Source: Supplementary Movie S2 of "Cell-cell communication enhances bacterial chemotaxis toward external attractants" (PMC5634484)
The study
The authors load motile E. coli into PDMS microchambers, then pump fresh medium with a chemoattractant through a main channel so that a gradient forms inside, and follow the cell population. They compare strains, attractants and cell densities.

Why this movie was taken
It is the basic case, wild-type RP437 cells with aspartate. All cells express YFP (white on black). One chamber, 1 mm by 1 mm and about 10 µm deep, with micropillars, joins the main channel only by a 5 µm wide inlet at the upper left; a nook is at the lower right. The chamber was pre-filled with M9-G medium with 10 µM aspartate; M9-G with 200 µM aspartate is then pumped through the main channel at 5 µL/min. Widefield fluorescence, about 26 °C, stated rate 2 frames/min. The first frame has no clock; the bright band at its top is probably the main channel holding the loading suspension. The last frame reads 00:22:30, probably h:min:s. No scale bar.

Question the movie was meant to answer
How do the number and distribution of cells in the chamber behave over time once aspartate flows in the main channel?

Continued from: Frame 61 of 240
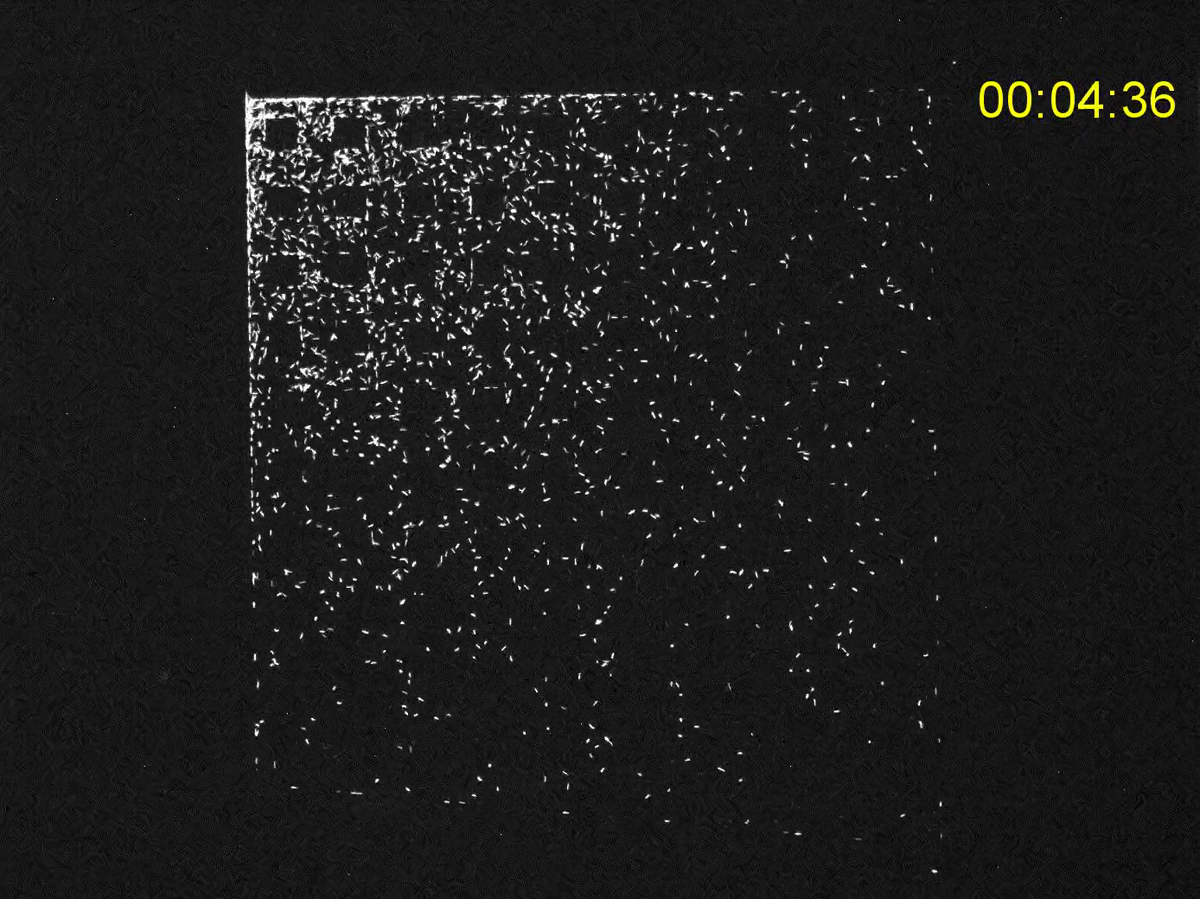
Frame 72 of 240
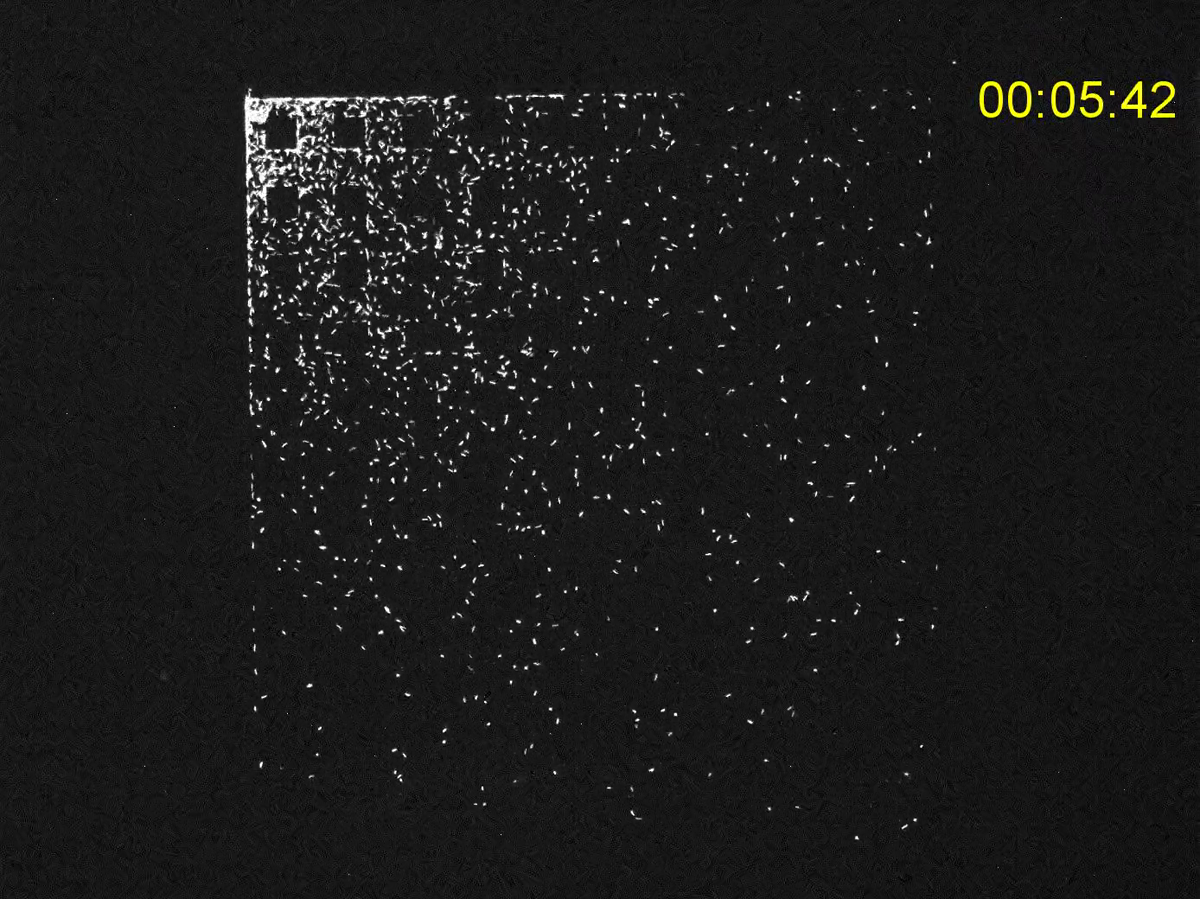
The population is condensing onto the aspartate source and draining through it at its fastest rate so far, about 300 cells per minute. Over these 66 s cells fill the inlet corner until individuals merge there and pack around the nearest pillar, while the outer part of the inlet quadrant thins. The wall bands also draw in toward the corner. The rest of the chamber loses about a third of its cells, although sparse swimmers still occasionally reach the nook. The pull therefore still reaches far cells, even if the gradient is probably steepest near the opening.

Cells now enter the inlet passage in greater numbers. They form a thick column at 5:12, thin by 5:18, when a faint streak leaves the mouth along the channel, fill it again at 5:30 and leave only a short remnant at 5:42. Such bursts suggest that the 5 µm opening passes cells in groups. The chamber's total falls by about a fifth, in cell number and in YFP signal alike, while the crowd within 300 µm of the inlet stays about constant. The missing cells have thus escaped into the channel, where flow carries them away, rather than being hidden in the corner.

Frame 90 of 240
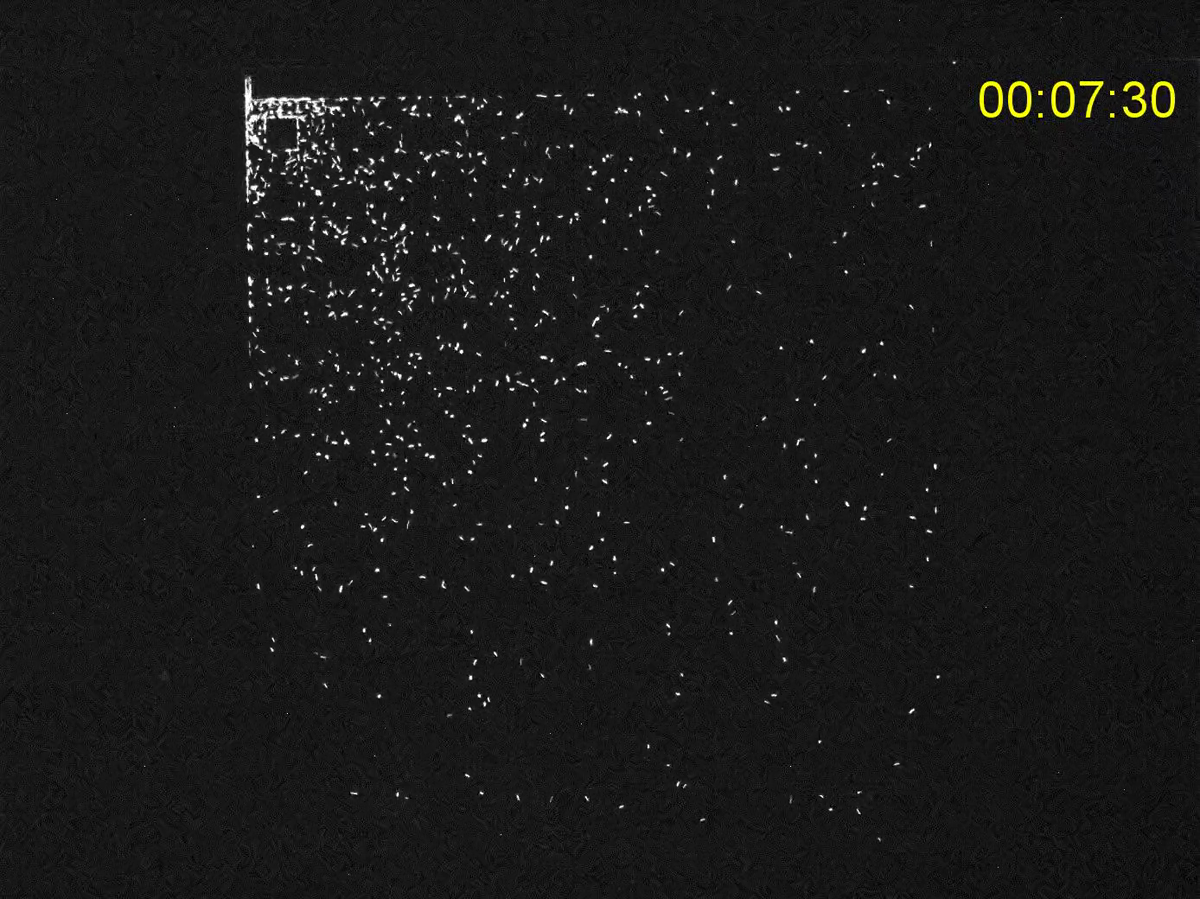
The population keeps draining out of the chamber, and the supply behind the corner crowd is running down: cells reaching the aspartate source leave faster than drift from behind replaces them. Over these 108 s the chamber loses about a third of its remaining cells, the inlet quadrant thins severely and the bands on both adjoining walls shorten toward the corner. The crowd beyond about 100 µm from the inlet thins first; the innermost corner stays dense until about 7:12, then also begins to loosen by 7:30. The far half loses cells rather than gaining any, so cells have not swum back. Remaining cells stay bright, so loss of YFP signal is an unlikely explanation.

Cells extend up the inlet passage in columns that shorten and refill, longest around 6:00-6:18 and again at 7:12-7:30. At 6:24 a faint streak runs from the mouth along one side of the channel, as expected for a cell swept off by flow. The 5 µm opening probably limits the rate of exit. Inside, several hundred cells still grade toward the inlet, so the bias persists, though aspartate accumulating in the chamber may be flattening the gradient.

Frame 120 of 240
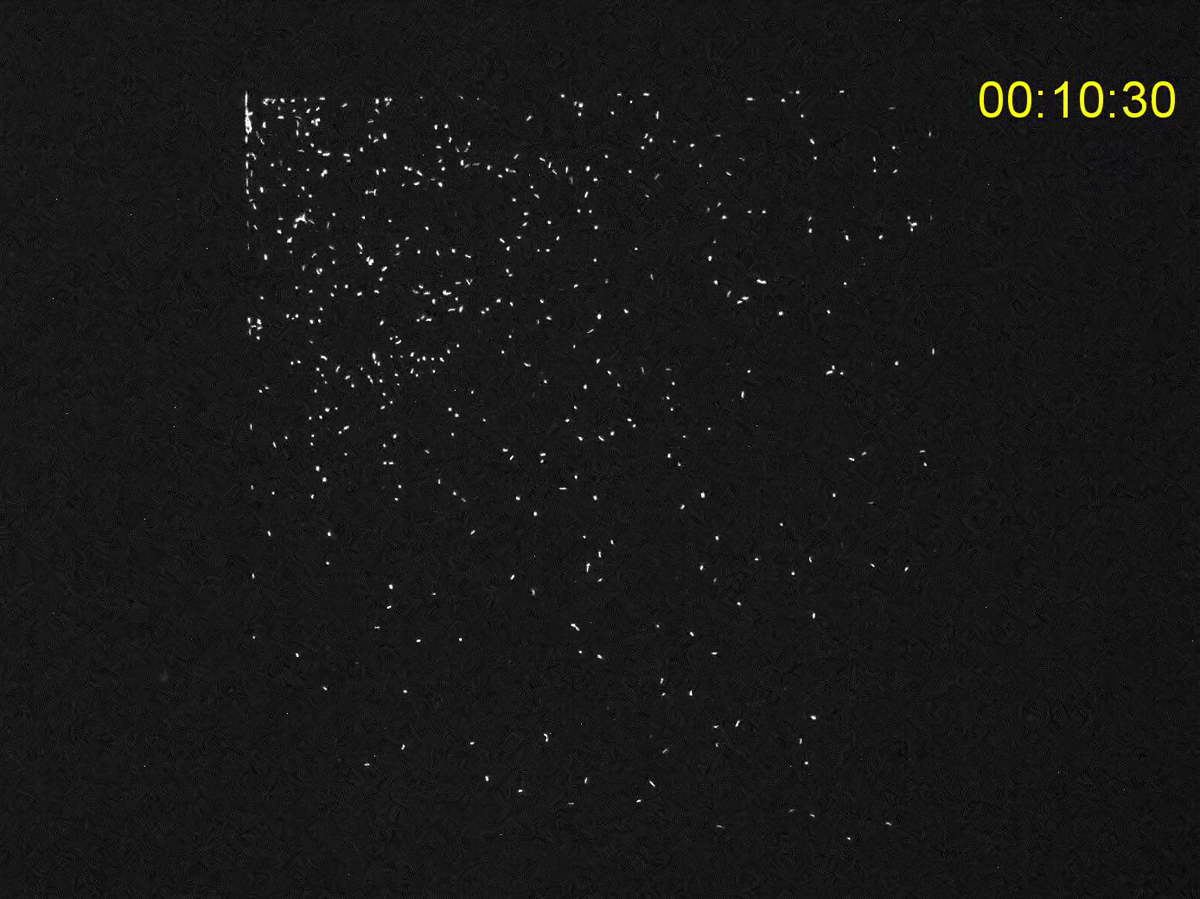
The population keeps draining through the inlet, and the crowd held at the aspartate source has largely dissolved. Cells in the inlet quadrant fall by roughly half over these 3 min, while the sparse far half gains none, so dispersal back cannot explain the loss. The corner pack loosens first, mostly by 9:00, and the bands on both adjoining walls then break up, leaving only a short cluster at the corner. Cells still occupy the passage up to 10:18, with streaks leaving its mouth at 8:00 and 9:00, but almost none is evident there at 10:30. Exit has slowed to about 110 cells per minute, probably because fewer cells arrive.

The remaining cells still grade toward the inlet, so the bias persists, but they form a broad, loose cloud. As the swimmers leave, a second class of cell becomes visible: about 70 cells, many of them in an interior group some 350-450 µm from the inlet, move only a few micrometres between frames. They are probably non-swimming cells left in place rather than weak climbers. Exit probably now outpaces supply at the corner; a flattening gradient, or early departure of the strongest responders, could also contribute.

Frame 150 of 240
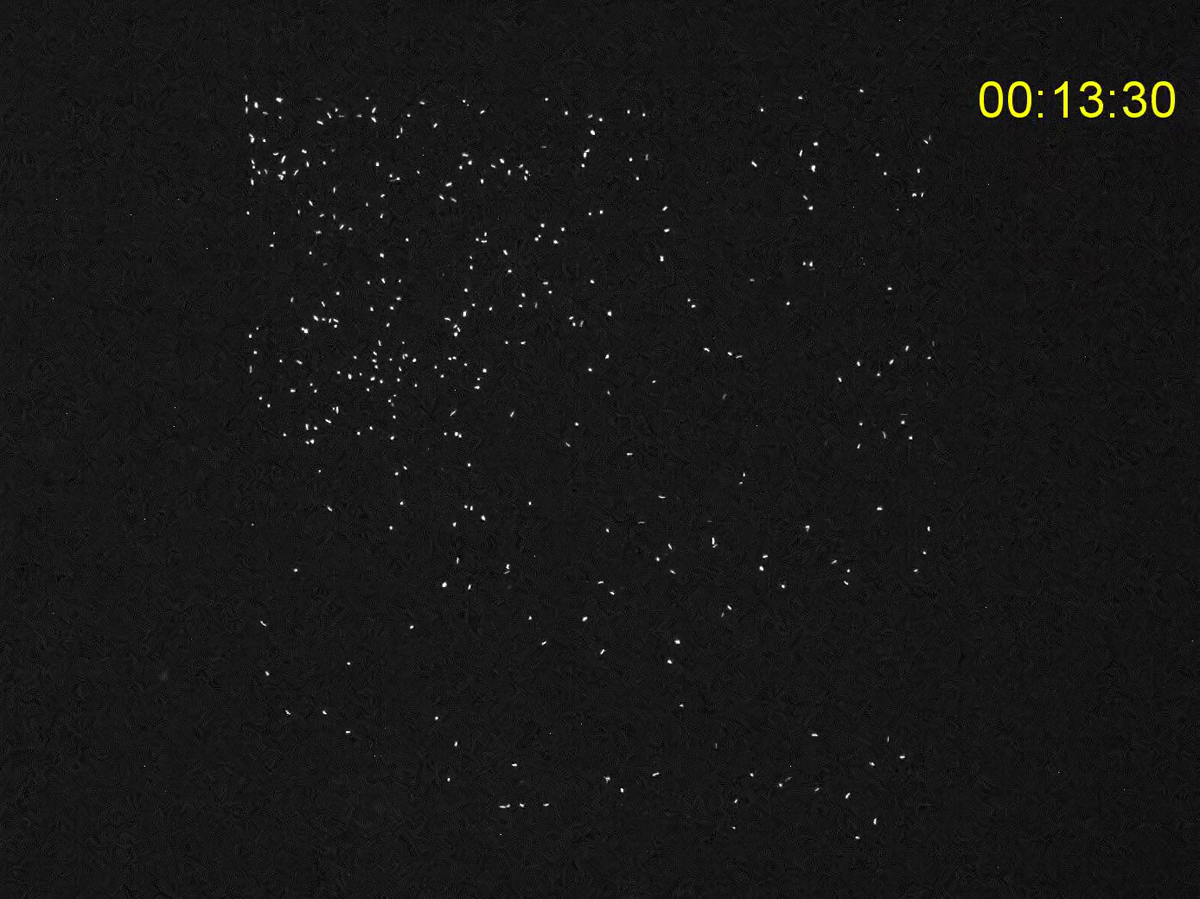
The population is still emptying through the inlet, but more slowly, at about 40 cells per minute, and cells no longer pile up at the aspartate source. Over these 3 min the inlet quadrant loses nearly a third of its cells without a matching gain in the far half. The wall bands fade into scattered cells, and a small corner group regathers around 12:00-12:30, then loosens by 13:30. Short strings of cells reoccupy the passage from 11:00 to about 13:30, and faint streaks leave its mouth at 11:00 and 11:30, so the gap at 10:30 did not mark the end of exit.

The cells left behind form a loose cloud reaching roughly halfway down the inlet-side wall. Its denser interior patch, about 350-450 µm from the inlet, is made mostly of cells that barely move: about two in three can be found again within 6 µm after 6 s, far more than chance, whereas few cells in the rest of the chamber can. The patch is therefore chiefly a group of non-swimming cells, exposed as the swimmers leave, and not a place swimmers are drawn to. Among the swimmers, probably the opening acts as a sink, removing arrivals while a flattening aspartate gradient biases runs only weakly.

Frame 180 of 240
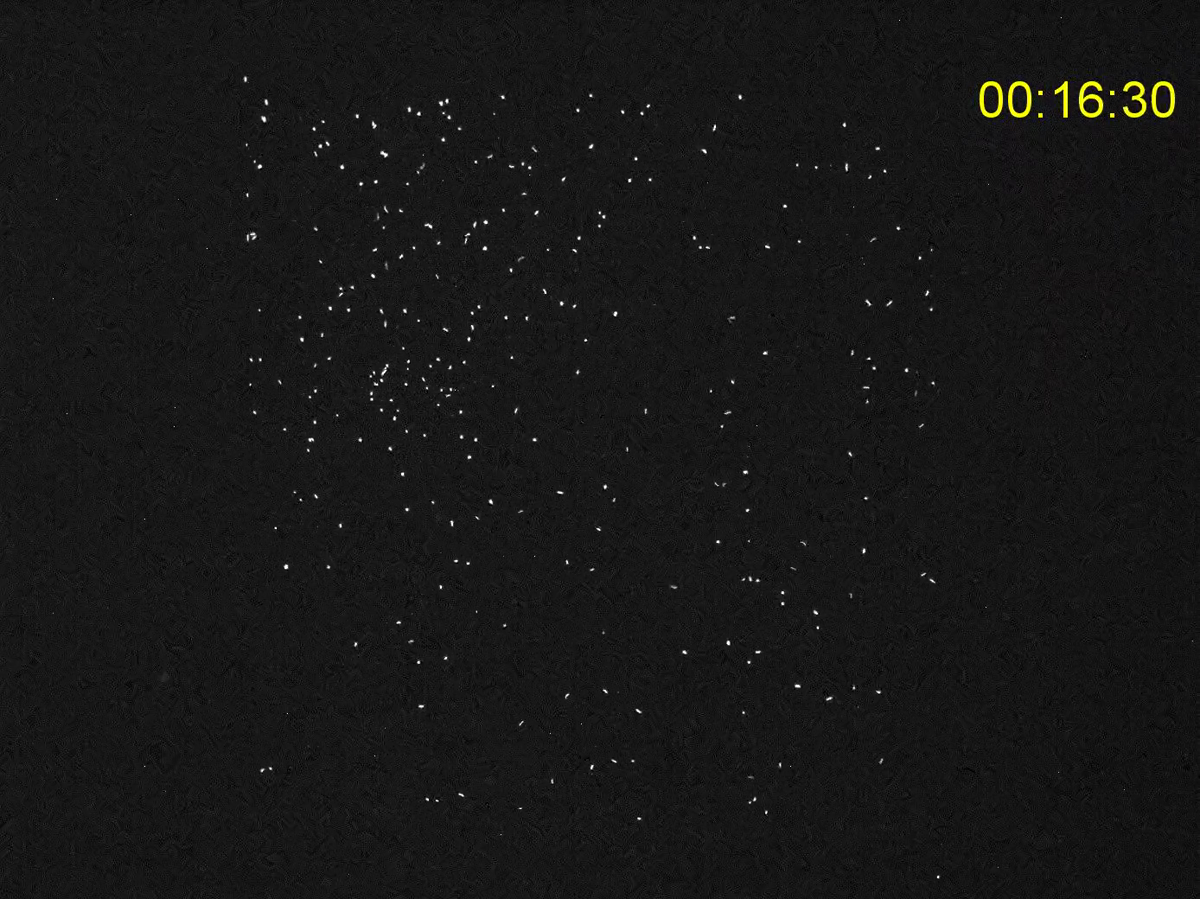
The population has passed from rapid draining into a slow leak of about 15 cells per minute, with the bias toward the aspartate source now weak. Over these 3 min the inlet quadrant loses about a fifth of its cells, mostly near the inlet. The far half changes little and an occasional cell still reaches the nook. A small corner group forms again at 14:00 with a short string in the passage, then disperses by 14:30. Later the passage holds at most a cell or so, which suggests that few now arrive to leave.

The remaining cells still favour the inlet half, and the interior patch has outlasted the corner crowd. It lasts because its cells hardly move. Individuals can be followed for minutes, and they wander with a diffusion coefficient of about 0.3 µm²/s, roughly what thermal motion alone should give a cell of this size. At that rate a cell drifts only a dozen micrometres or so in 3 min, so the patch needs no local attractant to hold it. They are probably cells without working flagella or energy. Elsewhere, aspartate has probably become more even, so adapted cells swim with nearly normal tumbling.

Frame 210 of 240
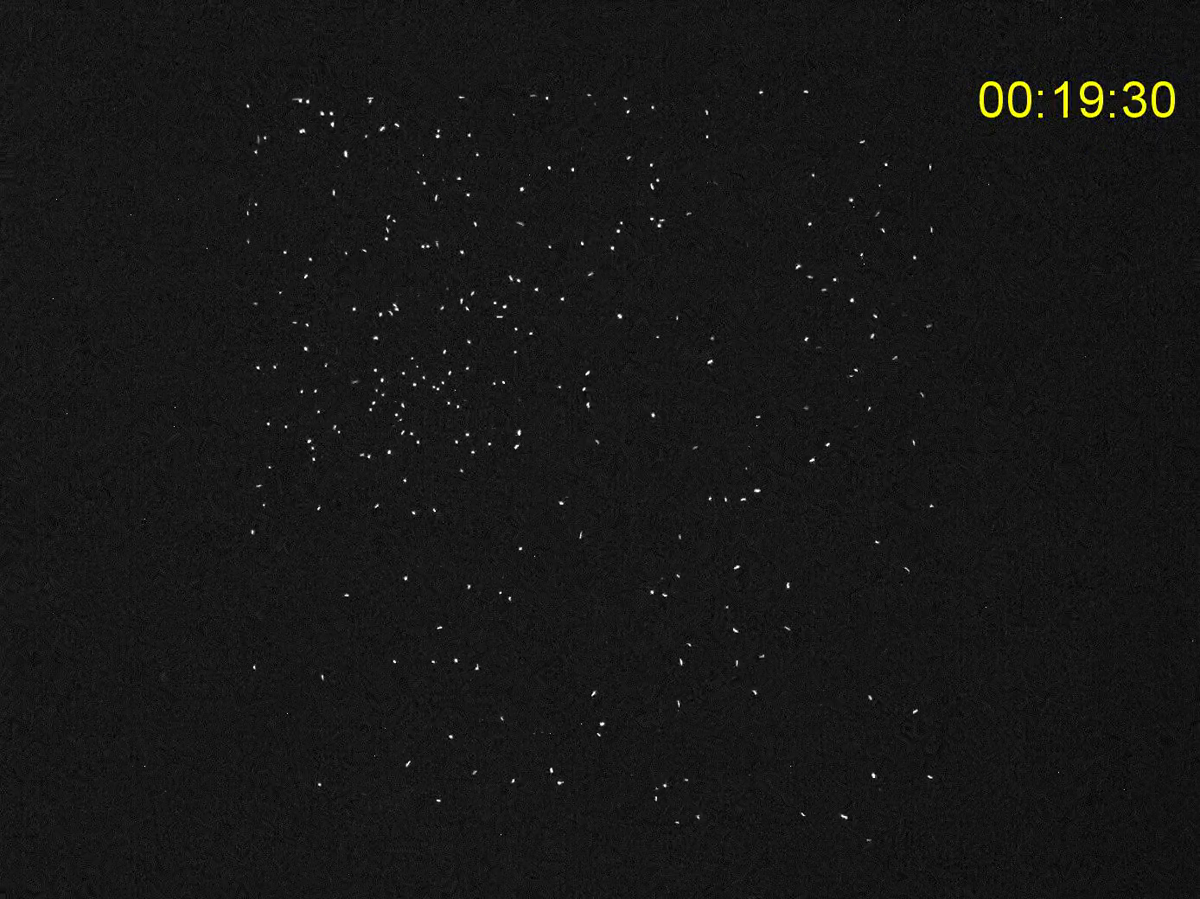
The population has nearly reached a steady state: averaged over frames, only about 4 cells per minute are still lost, nearly all from the inlet quadrant, while the far half stays about as sparsely filled. Single cells or pairs still appear in the passage now and then, as at 17:18 and 18:06, and only brief, small groups form at the corner. Aspartate has probably become nearly even, leaving adapted cells little change for Tar to report, and with so few swimmers left a slow leak would follow even from weakly biased or random encounters with the opening.

The interior patch persists with about 35 cells, two-thirds of them the slowly wandering, non-swimming kind. Swimmers would spread from a patch this size within minutes, but these cells move only by a few micrometres between frames, so their slowness alone keeps the group together. They now make up about a quarter of all cells in the chamber when those outside the patch are included, and they lie almost entirely in the half nearer the channel, along a loose arc around the inlet. That arc might mark how far inflowing liquid carried non-swimmers during loading, but this is a guess.

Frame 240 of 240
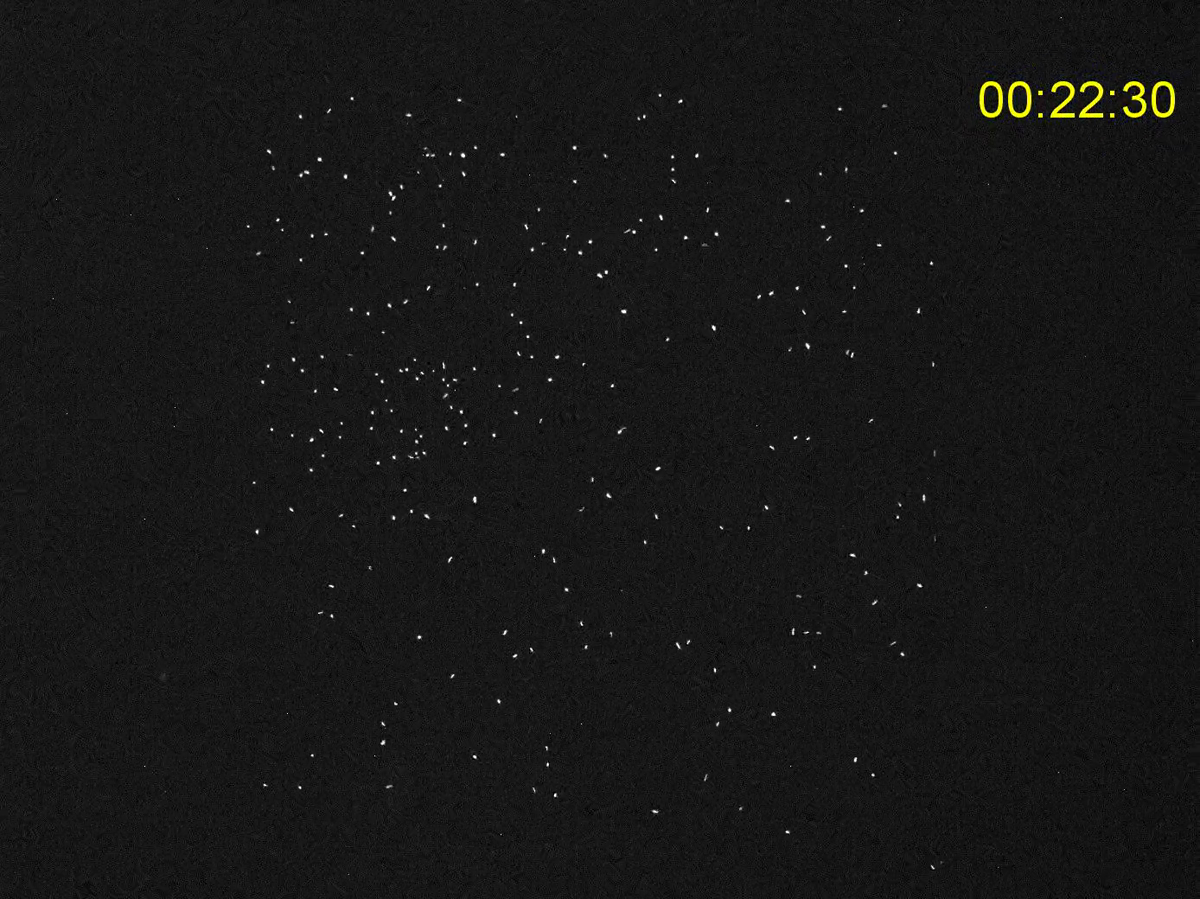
The population has settled into a near-steady residue of about 260 cells, roughly a ninth of the number present when flow began. The leak is not quite over: about 5 cells per minute still go, all from the inlet quadrant, and a single cell occasionally stands in the passage. Most of the residue still swims, changing arrangement from frame to frame. A loose group near the inlet around 20:00 disperses, and single cells again reach the nook. Aspartate has probably become nearly even, so adapted cells tumble at close to their normal rate and rarely find the opening. Even so, swimmers remain nearly twice as dense in the inlet quadrant as in the rest, so some weak bias may persist.

The interior patch stays because about three-quarters of its cells do not swim and merely wander by what looks like thermal motion.

Overall, the cells first climbed against their own density while already leaving, then about nine in ten left through the inlet. The residue has two parts: about 70 non-swimming cells, and nearly 200 swimmers that are either weak responders or were left without a usable gradient.

